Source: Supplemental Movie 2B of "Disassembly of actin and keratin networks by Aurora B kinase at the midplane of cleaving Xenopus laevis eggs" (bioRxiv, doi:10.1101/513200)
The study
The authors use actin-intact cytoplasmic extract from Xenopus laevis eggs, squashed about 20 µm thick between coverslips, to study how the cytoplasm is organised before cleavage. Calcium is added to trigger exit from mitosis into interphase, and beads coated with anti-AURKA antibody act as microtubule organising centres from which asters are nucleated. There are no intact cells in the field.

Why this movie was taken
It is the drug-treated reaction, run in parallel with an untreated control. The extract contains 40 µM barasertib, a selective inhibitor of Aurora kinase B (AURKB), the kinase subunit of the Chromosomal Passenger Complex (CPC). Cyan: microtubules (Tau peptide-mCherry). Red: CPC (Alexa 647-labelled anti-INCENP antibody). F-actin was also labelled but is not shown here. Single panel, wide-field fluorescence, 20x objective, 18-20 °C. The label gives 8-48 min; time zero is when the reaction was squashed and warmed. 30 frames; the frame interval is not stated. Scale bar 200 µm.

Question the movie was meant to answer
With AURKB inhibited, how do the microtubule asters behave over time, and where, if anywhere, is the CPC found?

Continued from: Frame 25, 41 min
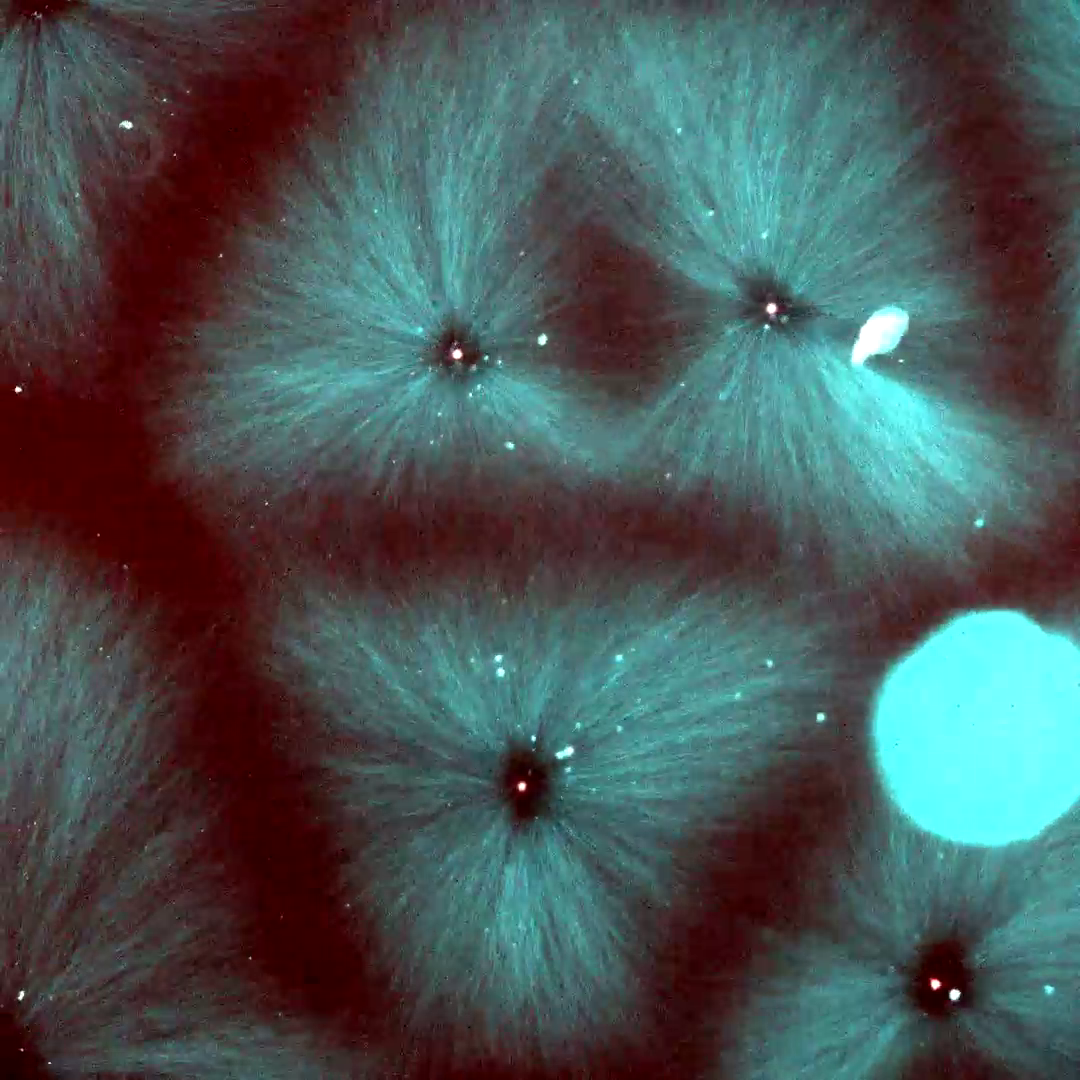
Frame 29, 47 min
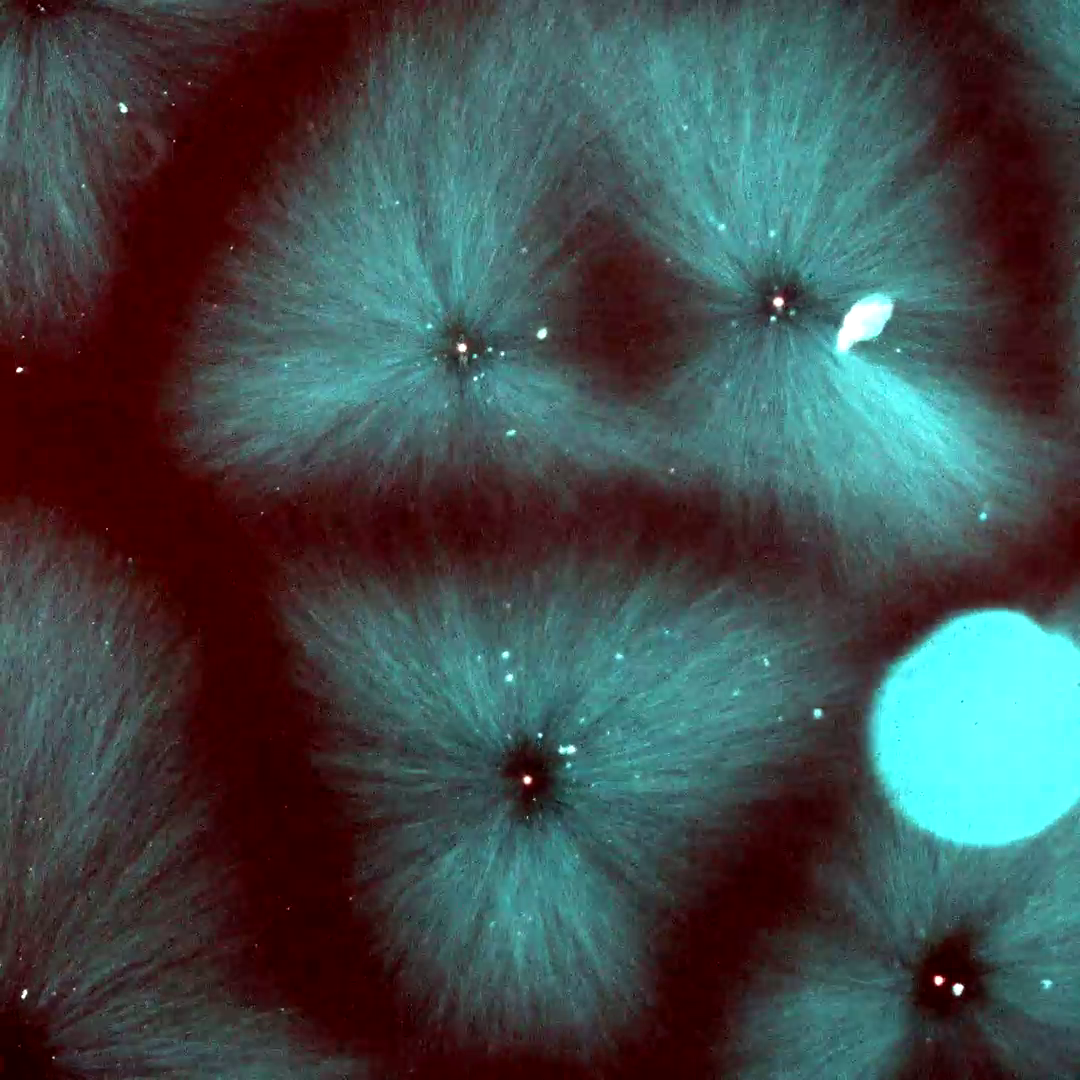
The upper pair stays linked below its pocket, but by a thinning mesh. The bridge becomes broader and fainter and the pocket extends down into it, so crosslinking there was evidently not permanent. At the upper end a few fine microtubules cross, yet the clearing there is about as deep as at 41 min, so the two asters neither rejoin nor separate further on that side. Continued polymerization, loss and rearrangement probably explain these local changes.

The hollows have essentially stopped growing, and the upper-left one becomes shallower, perhaps as microtubules and small particles return. Contraction weakens further: the aggregate approaches the upper-right bead at roughly 4 µm/min, while smaller particles move inward more slowly or barely at all. Shared drift is small and bead spacing holds.

The gap above the lower aster persists and darkens without an INCENP line, and the haze remains slightly stronger over the asters than in the gap. Without AURKB activity, asters still grow, contact and reorganise here, but no CPC-marked boundary is detectable; gaps alone aren't evidence of one.

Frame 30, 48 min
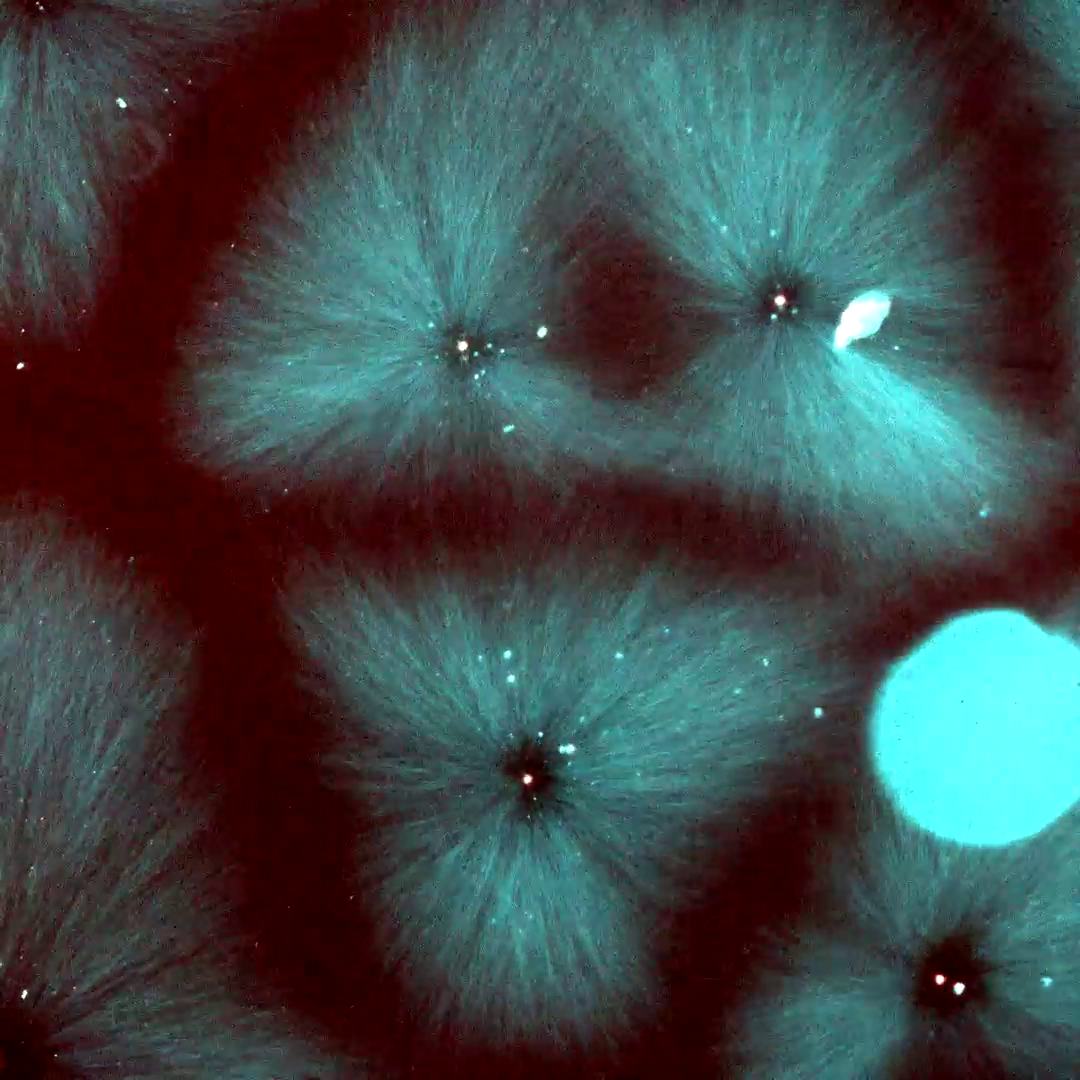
The asters are close to a steady arrangement, with microtubules still turning over locally. Bead spacing, the bead hollows and the outer margins hold over this last minute or so, and the aggregate moves only a few µm closer to its bead, so residual contraction is weak.

Between the upper pair, the pocket looks slightly broader and its lower edge sharper, while the fading mesh beneath it still links both asters. Microtubules around the pocket are probably fluctuating through growth, loss and sliding, with only a slow net clearing on the lower side.

INCENP still forms no line in the linking mesh, around the pocket or in the gap above the lower aster. What contrast its haze has follows the microtubule arrays, including the dense sector beside the aggregate, and could be weak binding or signal spill-over. With AURKB inhibited, asters grow and meet without detectable CPC recruitment. Late gaps show that contraction and microtubule loss can separate arrays without a visible CPC line. The parallel untreated reaction has bright CPC lines at its contacts, so inhibited AURKB is the likeliest reason for their absence.

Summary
Anti-AURKA beads act as stand-in centrosomes in cytoplasm leaving mitosis. At 8 min the asters are separate, with radii near 90 µm. By 14 min their radii have roughly doubled while the periphery stays microtubule-rich, so nucleation away from the bead probably contributes. The upper pair meets at about 11–12 min, and the upper-right and lower asters at 15–16 min. By 19 min microtubules are nearly continuous at some contacts, although sparse patches lie between the upper beads and between the upper-left and lower asters.

Inward particle movement starts during growth, from about 14 min. Expansion stalls by 18–19 min; margins then slip back and microtubules bundle, probably through dynein pulling or actomyosin contraction. Small particles soon slow, but the aggregate and upper-right bead close at about 8 µm/min until 36 min. Hollows open around all clearly visible beads by 30 min, yet the arrays stay radial. Gaps deepen to the end, especially above the lower aster, while a thinning mesh still links the upper pair. INCENP marks beads and an aggregate, plus a diffuse haze, but forms no line between asters.

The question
With AURKB inhibited, asters grow, meet, initially mingle at some contacts, then partly separate. INCENP forms no detectable line at contacts or along later gaps through 48 min. The parallel untreated reaction shows CPC lines by 12–14 min that brighten and persist, so the absence fits blocked recruitment. The same field's F-actin record shows no clear band of clearing at contacts.

Signal on beads could be antibody binding or bead fluorescence. The haze is nearly even at 19 min but later is stronger over microtubules than in gaps. Weak microtubule binding, spill-over from the microtubule channel or exclusion could cause this; it is not boundary recruitment. Very weak recruitment could still hide in it, and wide-field images cannot prove antiparallel overlap.

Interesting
1. Asters separate without a visible CPC line. The upper beads move from roughly 205 to 270 µm apart, mostly by 30 min, although related work reports that AURKB inhibition blocked bead movement [PMC7759381]. The upper-right bead does most of the moving, toward the aggregate, which moves toward it, so mutual pulling may explain this one pair better than aster–aster interaction. Asymmetric dynein pulling, contraction or CPC-independent pruning remain possible. Image F-actin and growing plus ends while inhibiting dynein or disrupting actin, in fields without aggregates.

2. Arrays stay radial after their centres hollow, whereas the untreated asters stay mostly filled around their beads. At the lower bead the INCENP haze dips before microtubules clear, so packed organelles may exclude probes first, with microtubule release later. Off-target AURKA inhibition is also possible: the drug's active form prefers AURKB more than 30-fold in vitro [PMC4685510], but the dose is high. I am confident of the hollows, unsure of the mechanism. Track EB1 comets and membranes, and measure AURKA activity at this dose.

3. A dense microtubule sector fans outward from the aggregate as it nears the upper-right bead. In the same field's F-actin record, an actin-poor wake opens behind the aggregate next to this sector. The aggregate may nucleate, capture or compact microtubules while being dragged through the actin gel. The association is clear by 41 min, but comes from one aggregate. EB1 tracking and inert aggregates would separate these possibilities.

